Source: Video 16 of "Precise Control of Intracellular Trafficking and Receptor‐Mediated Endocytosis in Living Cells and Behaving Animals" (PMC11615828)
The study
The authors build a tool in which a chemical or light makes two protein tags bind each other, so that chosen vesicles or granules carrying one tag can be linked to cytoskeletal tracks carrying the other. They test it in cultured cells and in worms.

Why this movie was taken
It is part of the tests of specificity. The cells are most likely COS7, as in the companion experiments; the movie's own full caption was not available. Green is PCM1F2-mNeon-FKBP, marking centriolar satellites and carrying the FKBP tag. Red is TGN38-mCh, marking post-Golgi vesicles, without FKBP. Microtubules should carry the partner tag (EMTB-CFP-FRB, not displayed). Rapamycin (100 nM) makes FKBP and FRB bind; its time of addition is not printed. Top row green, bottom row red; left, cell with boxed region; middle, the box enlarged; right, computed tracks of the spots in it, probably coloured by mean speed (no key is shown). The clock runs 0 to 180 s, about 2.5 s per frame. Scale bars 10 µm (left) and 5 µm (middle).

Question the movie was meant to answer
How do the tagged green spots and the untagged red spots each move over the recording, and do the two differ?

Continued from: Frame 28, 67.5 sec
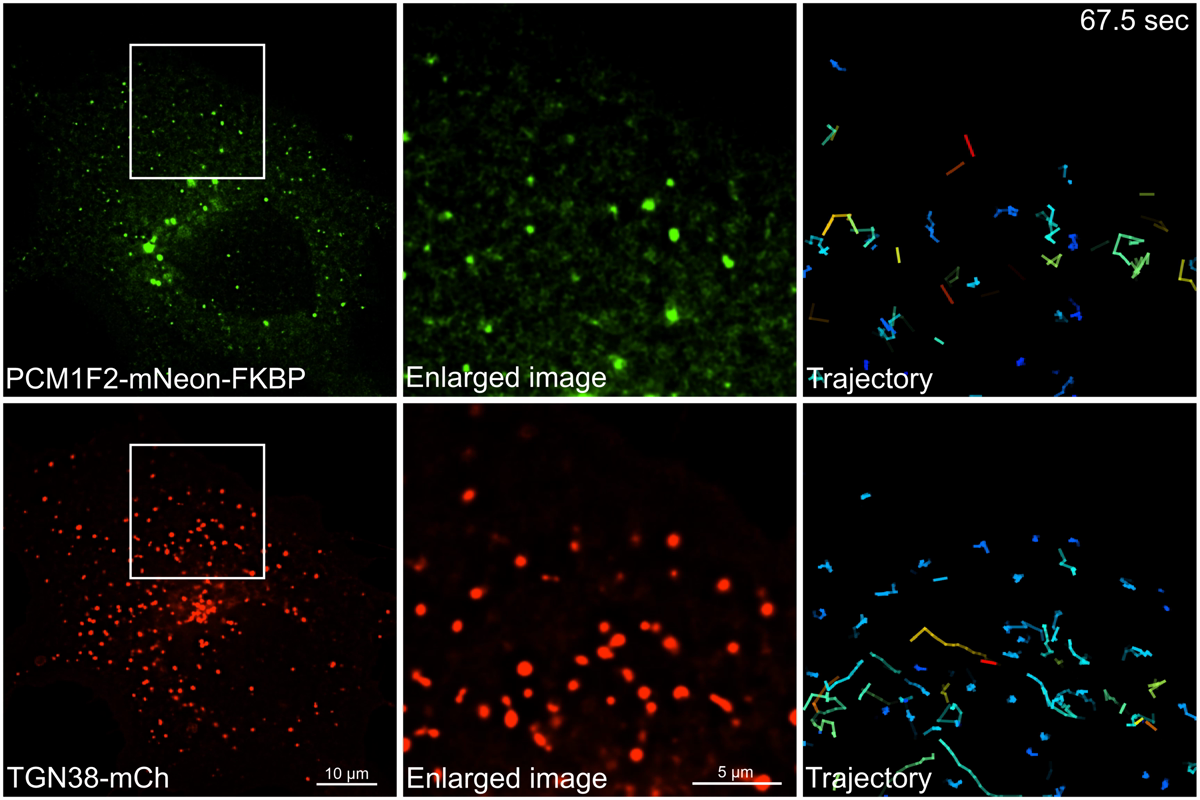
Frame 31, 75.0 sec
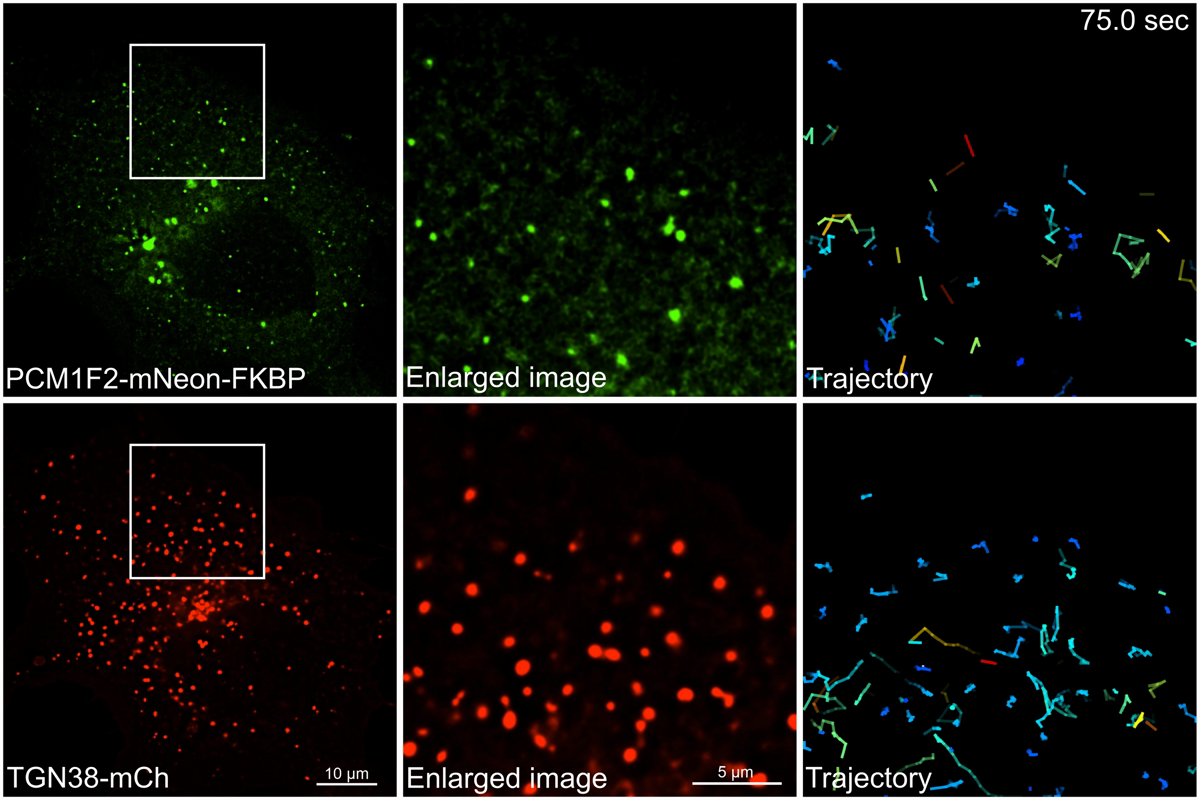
TGN38 vesicles show their fastest convincing run so far. The one that had just pulled clear of the branched cluster continues sideways through the cytoplasm for about 4 µm in 7.5 s, starting near 0.7 µm/s and slowing as it goes, probably hauled by a microtubule motor. The tracks capture little of this run, so they may underreport fast untagged transport. A close pair also parts: one carrier steps about 1 µm outward within 2.5 s and halts, while the other moves inward by over 1 µm. Opposing motors, or tracks of opposite polarity, could explain this.

The two satellites I could no longer separate are distinct again, so they had overlapped or touched, not fused. The granule that had moved edgeward holds for 5 s, then vanishes as a similar one appears about 2 µm away, perhaps a fast run, though focus change is possible. A deeper satellite barely moves. Satellites thus look mixed: some held, others apparently mobile.

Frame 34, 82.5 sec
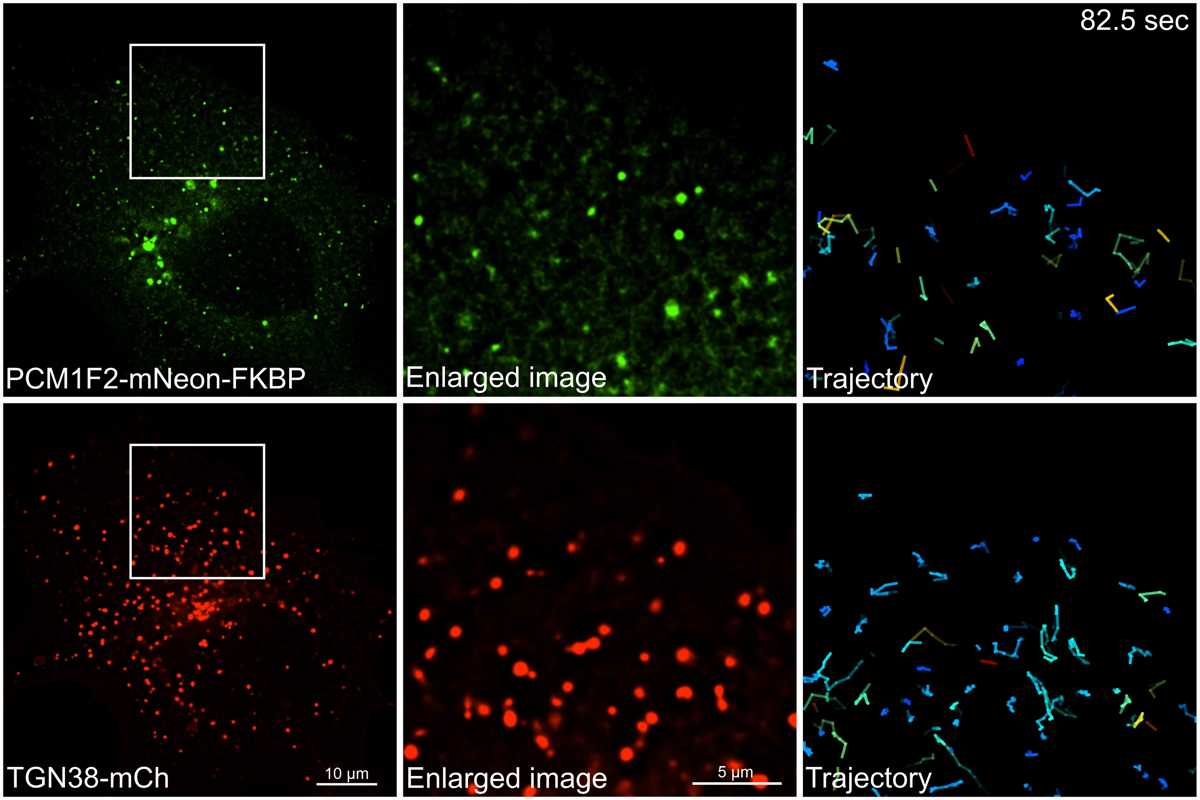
TGN38 vesicles continue short, motor-like moves ending beside other vesicles. One near the cell edge travels about 1.3 µm in 2.5 s (near 0.5 µm/s), slows over the next step, then stops alongside a stationary neighbour, still separate. Another rests, then covers about 1.4 µm in 5 s. A touching pair shifts nearly 1 µm against a third, forming a three-lobed chain; contact or overlap suffices, without fusion.

Satellites remain mixed. One of the bright pair disappears from beside its partner as a similar granule appears about 1.5 µm edgeward by 77.5 s, then changes little, while the partner holds. A fast run and arrest is plausible, but the tracks do not link them. The largest deeper satellite stays within about 0.3 µm. A third, large until 77.5 s, shrinks and is replaced by dim spots, through dispersal or focus loss. Some satellites could be tethered, but selective restraint across the population is still not shown.

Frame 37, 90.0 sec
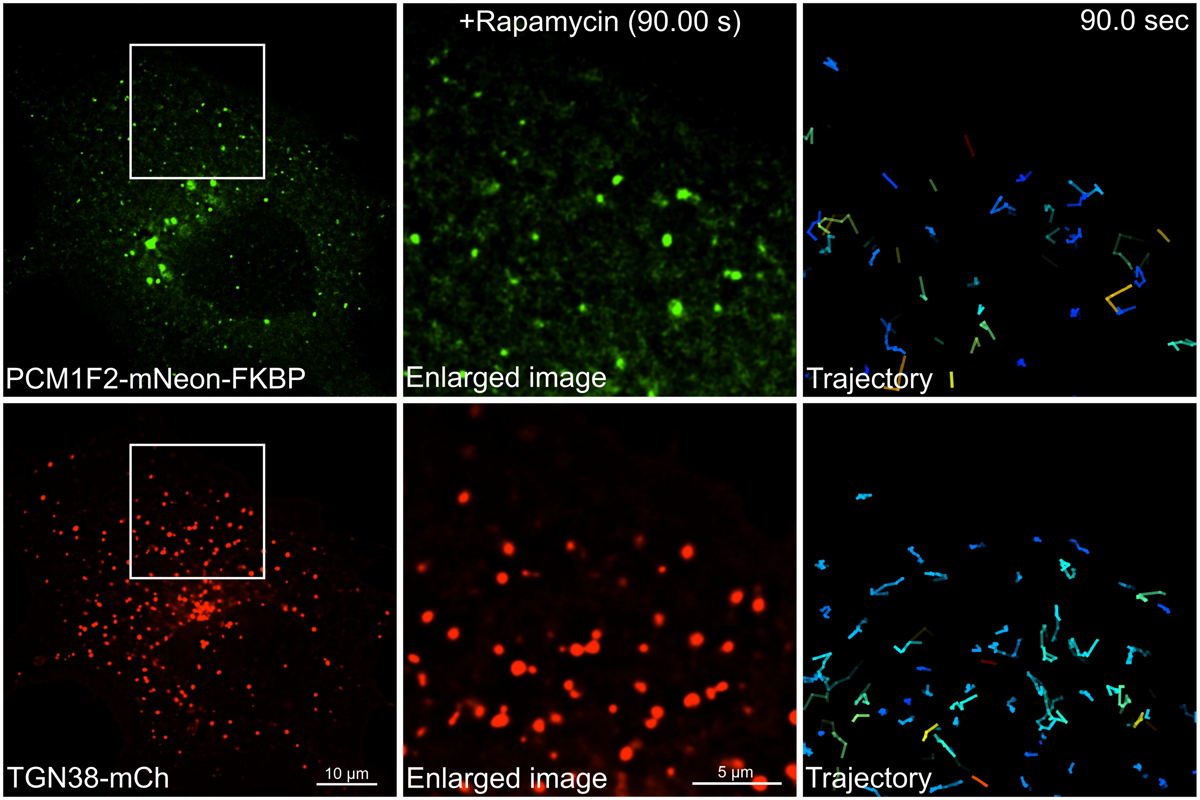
The rapamycin label now appears at 90 s, so everything so far was baseline. My earlier readings of still satellites as possible rapamycin tethering were wrong: they must reflect pauses, drag or unengaged motors without the drug-induced crosslink. From here, rapamycin must enter the cell and bridge FKBP to FRB. In other cells this takes seconds to minutes, so no effect can be judged in this frame.

The baseline is also not the same for the two cargoes. The largest satellite in the box stays nearly fixed, the bright one above it drifts by about 0.7 µm, and two neighbours draw together into one elongated shape, probably contact or overlap. Yet across the prominent satellites the typical displacement in 2.5 s has been about 0.3 µm, with about a third above 0.5 µm, against about 0.15 µm and one in nine for TGN38 vesicles. The satellites start as the livelier population.

TGN38 membrane remains active. A thin, hooked tubule bridges to a round vesicle, then straightens and seems to separate, plausibly pulled by motors. Elsewhere, the touching pair pivots about 1 µm to lie in line with a larger vesicle. The test is whether satellites now slow while TGN38 vesicles do not.

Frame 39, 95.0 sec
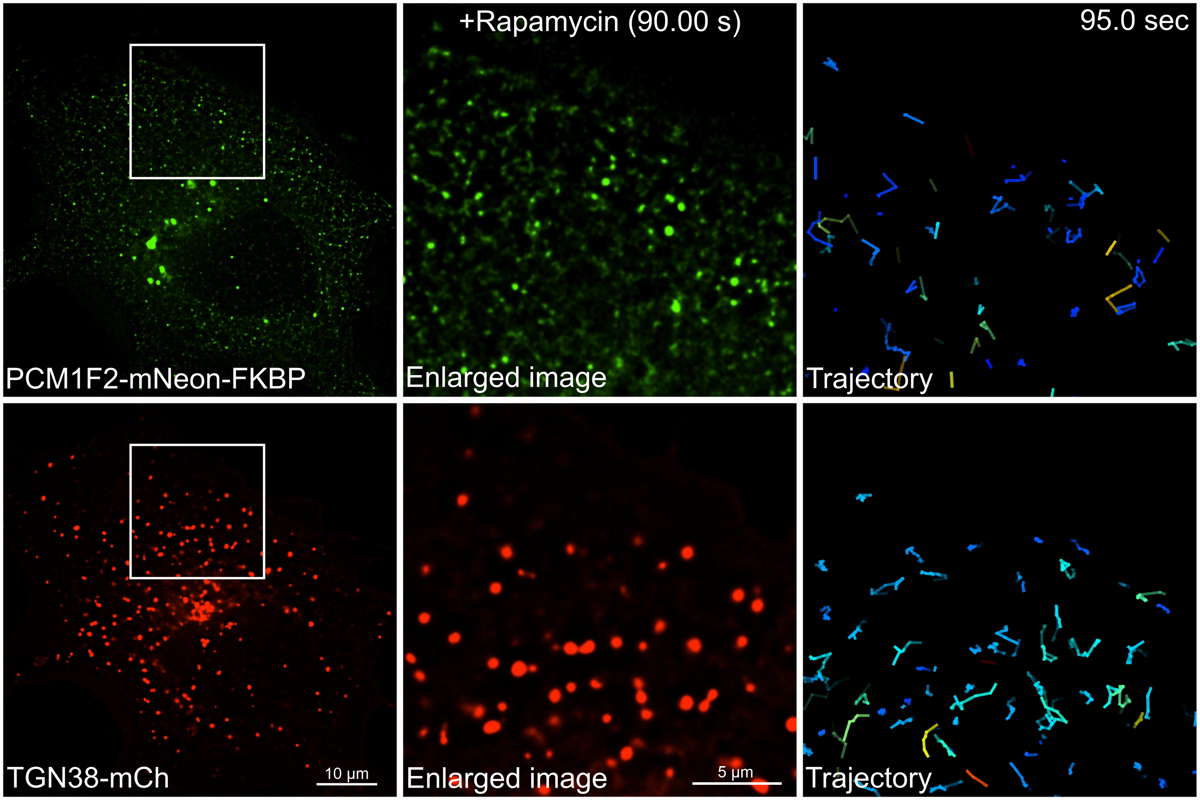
Within 5 s of the rapamycin label the satellite marker both reorganises and begins to stop, while TGN38 vesicles keep their sharp, dispersed appearance. By 92.5 s PCM1F2's soft cytoplasmic haze has broken up near the cell edge into many small, distinct granules, some in short curved rows by 95 s, while the deeper cytoplasm is still hazy and follows a few seconds later. Rapamycin is probably capturing small or unassembled PCM1F2-FKBP on EMTB-FRB microtubules, so diffusing material becomes resolvable; the thin margin may respond first because the drug reaches it sooner. A focus shift could also reveal small granules, but the unchanged sharpness of TGN38 argues against a large one. Microtubules are not displayed, so capture on them remains an inference.

The arrest is already visible. From 92.5 to 95 s the new granules keep their pattern instead of being reshuffled as in every earlier pair of frames, and prominent satellites typically move less than 0.1 µm, against about 0.3 µm per 2.5 s at baseline.

TGN38 traffic continues: a carrier leaves the touching pair and moves about 1 µm away, and another close pair parts by over 1 µm. The early effect is thus selective for PCM1F2 in both distribution and motion.

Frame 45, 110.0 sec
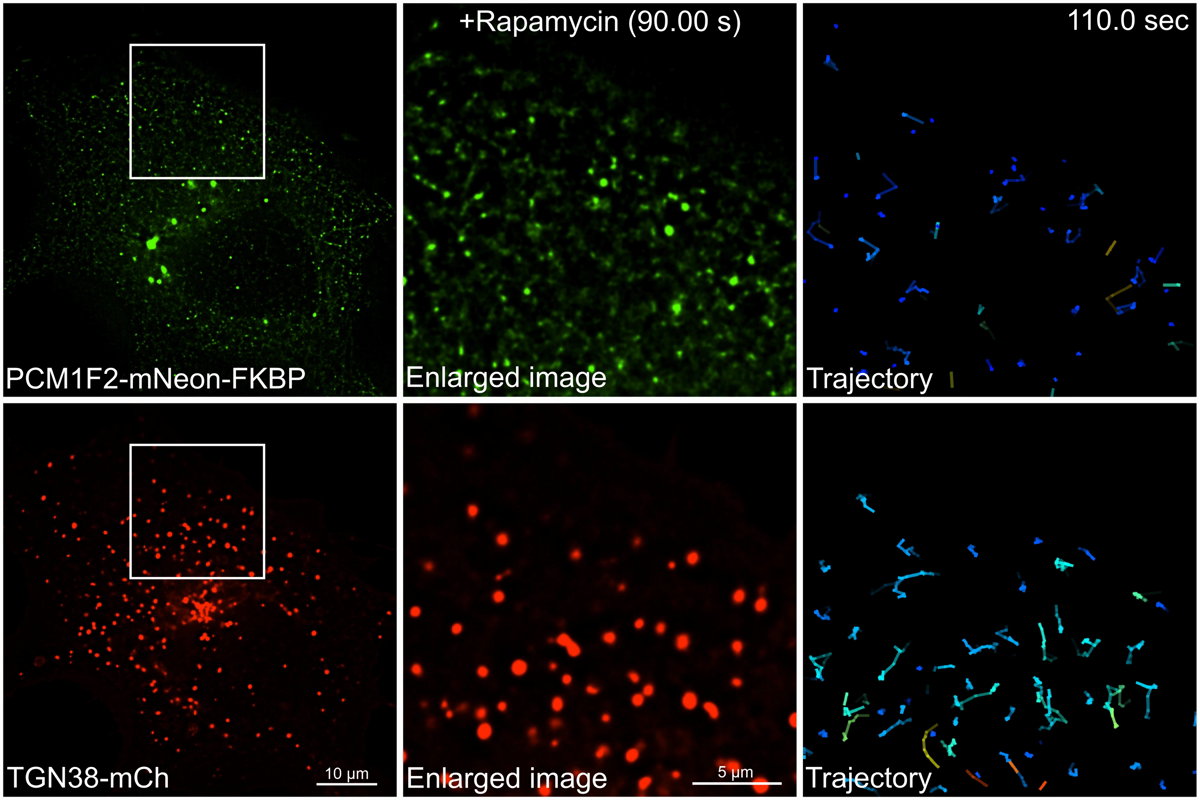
The satellites are now arrested as a population, as expected if rapamycin is bridging PCM1F2-FKBP to EMTB-FRB. The process is complete within about 10 s of the drug label: from 97.5–100 s onward large and small PCM1F2 granules keep nearly the same constellation from frame to frame, including the deep cytoplasm, which stabilised last. Prominent satellites now typically move only about 0.05 µm in 2.5 s, and most end these 15 s within about 0.15 µm of where they began. The fast satellite tracks still on display are fading remnants of earlier motion, so the tracks understate how abrupt the stop was. Because the fine granules and short rows persist, the change at 92.5 s was not a passing focus flicker.

TGN38 vesicles stay mobile. A two-lobed carrier swings to a new orientation by 97.5 s, a touching pair pivots around 107.5 s, and a small vesicle nearby moves about 1 µm. Motors, or flexing microtubules, could drive these moves. Long TGN38 runs are scarce, and large steps are about half as frequent as at baseline, perhaps chance, perhaps brief crowding of the newly decorated tracks. Even so the typical vesicle jitters two to three times as far as a satellite, so the contrast is already sharp.

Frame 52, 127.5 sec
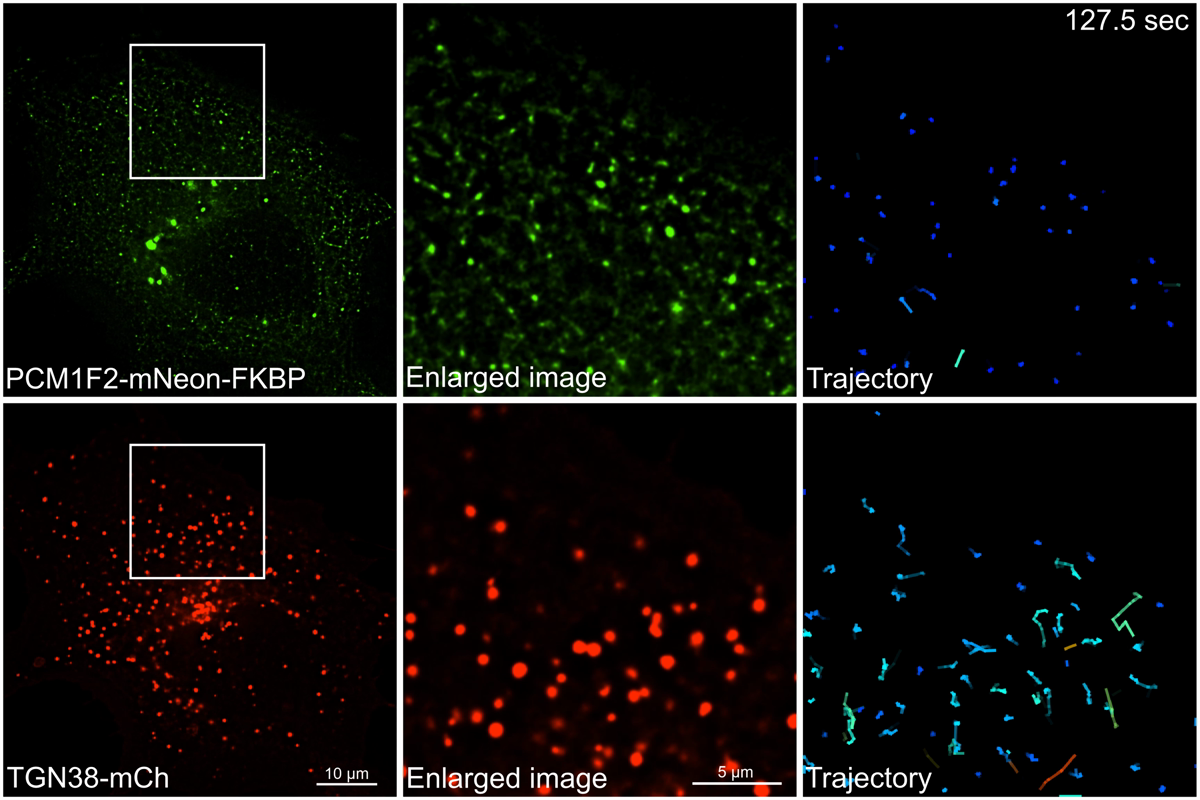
Rapamycin keeps the satellites locked down. The large granules hold position within about 0.5 µm, most much less, and the whole fine PCM1F2 pattern changes little from frame to frame. The older, longer satellite paths have now faded from the display, so the tracks finally show what has been true since about 100 s: they are points almost everywhere. Only a couple of short links persist, one of them fast and doubtful. Fine PCM1F2 signal also reads a little more as short strands, as expected if FKBP-tagged material is held along EMTB-FRB microtubules, although these are still not displayed.

TGN38 vesicles keep running. A rod-shaped carrier leaves a large vesicle and appears to travel 5–6 µm outward in 10 s (about 0.6 µm/s), ending against another vesicle. The large vesicle later jumps about 1.5 µm within 2.5 s and halts, while a third parts from its partner and zigzags. Motors and tracks therefore still work for membrane cargo. Long runs, scarce in the first seconds after the drug, are back while the satellites stay still, so a general stop of transport is unlikely and the case for selective tethering is considerably stronger.

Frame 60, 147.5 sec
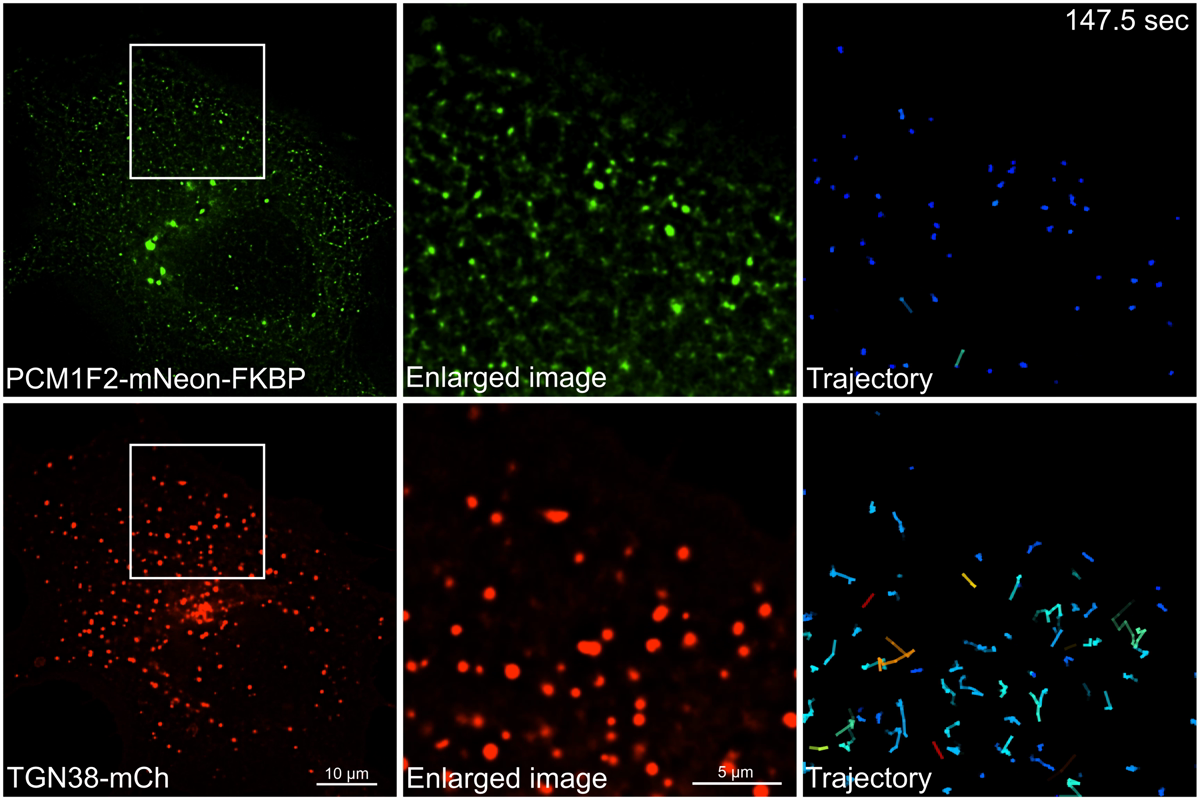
The two cargoes now behave very differently, as expected if rapamycin holds only the FKBP-tagged satellites on microtubules. The prominent peripheral satellites shift by only about 0.2–0.3 µm in 20 s. Their tracks stay compact points and the two leftover links fade without fast replacements, so the arrest is sustained rather than a shared pause. The fine PCM1F2 strands persist, fitting stable capture on EMTB-FRB microtubules, which remain undisplayed.

TGN38 membrane makes its longest run yet. A rod-shaped carrier pulls out of a cluster, accelerates sideways to about 0.7 µm/s, nearly pauses by 140 s, then turns toward the cell edge and regains that speed, covering about 8 µm in all. The pause and turn suggest a switch between microtubules, and the rod reorients as it goes, probably under motor pull. A touching pair nearby hardly moves, so not every vesicle is running. Even so, usable tracks and active motors argue against a general transport block and strongly support selective tethering.

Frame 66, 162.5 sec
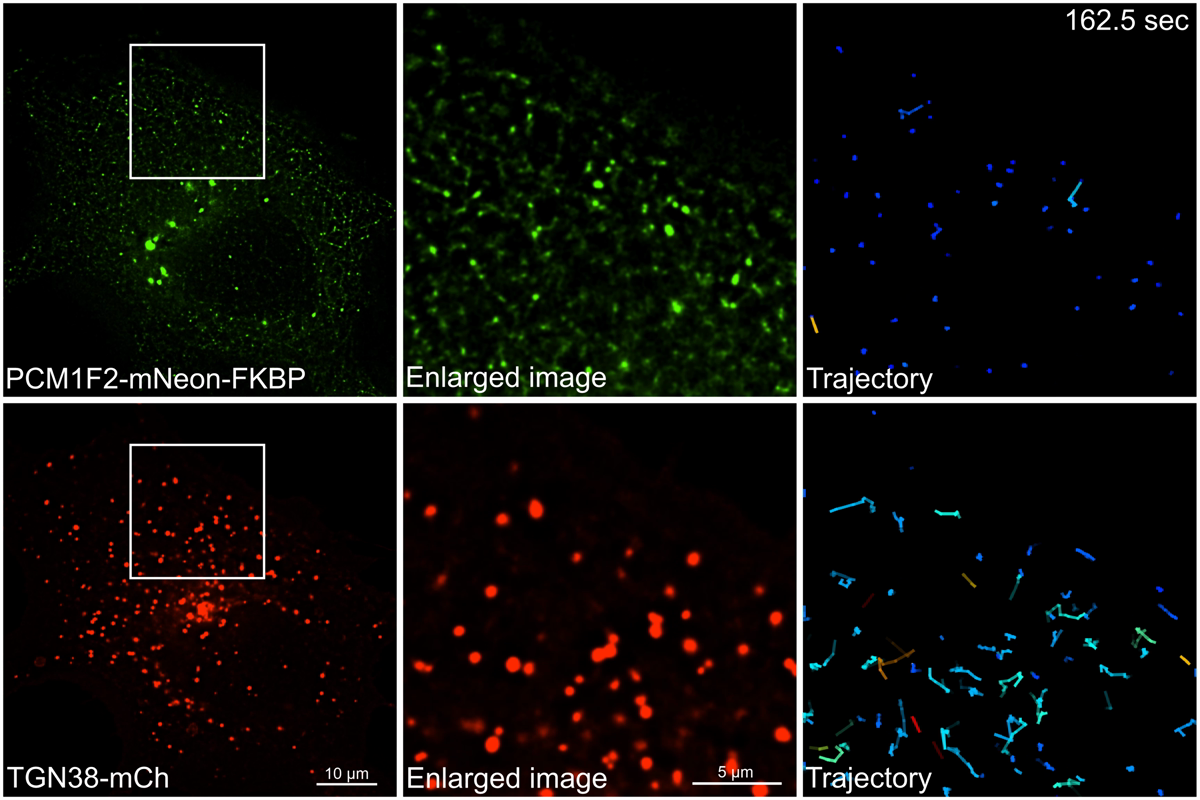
Rapamycin's hold on the satellites persists but is not absolute, while TGN38 traffic continues. The prominent peripheral satellites stay within about 0.2 µm, and the fine PCM1F2 signal still lies in short beaded rows, as expected of material bound along EMTB-FRB microtubules. Three new satellite links of about 1 µm do appear, however. They arise among small, dim granules, so they could be linking errors, flexing microtubules or brief escapes. Tethering thus probably holds most satellites rather than every one.

TGN38 vesicles still start and stop. One near the cell edge moves about 2.3 µm in stages, pausing for 5 s before its fastest step (0.9 µm in 2.5 s). The rod-shaped carrier that made the long run rests for 10 s, then shifts almost 1 µm toward its trailing tail and rounds up, possibly after losing motor tension or by reversing. Deeper in, a small carrier separates from an elongated vesicle by about 1.4 µm, and a touching pair pivots against a neighbour without clear fusion.

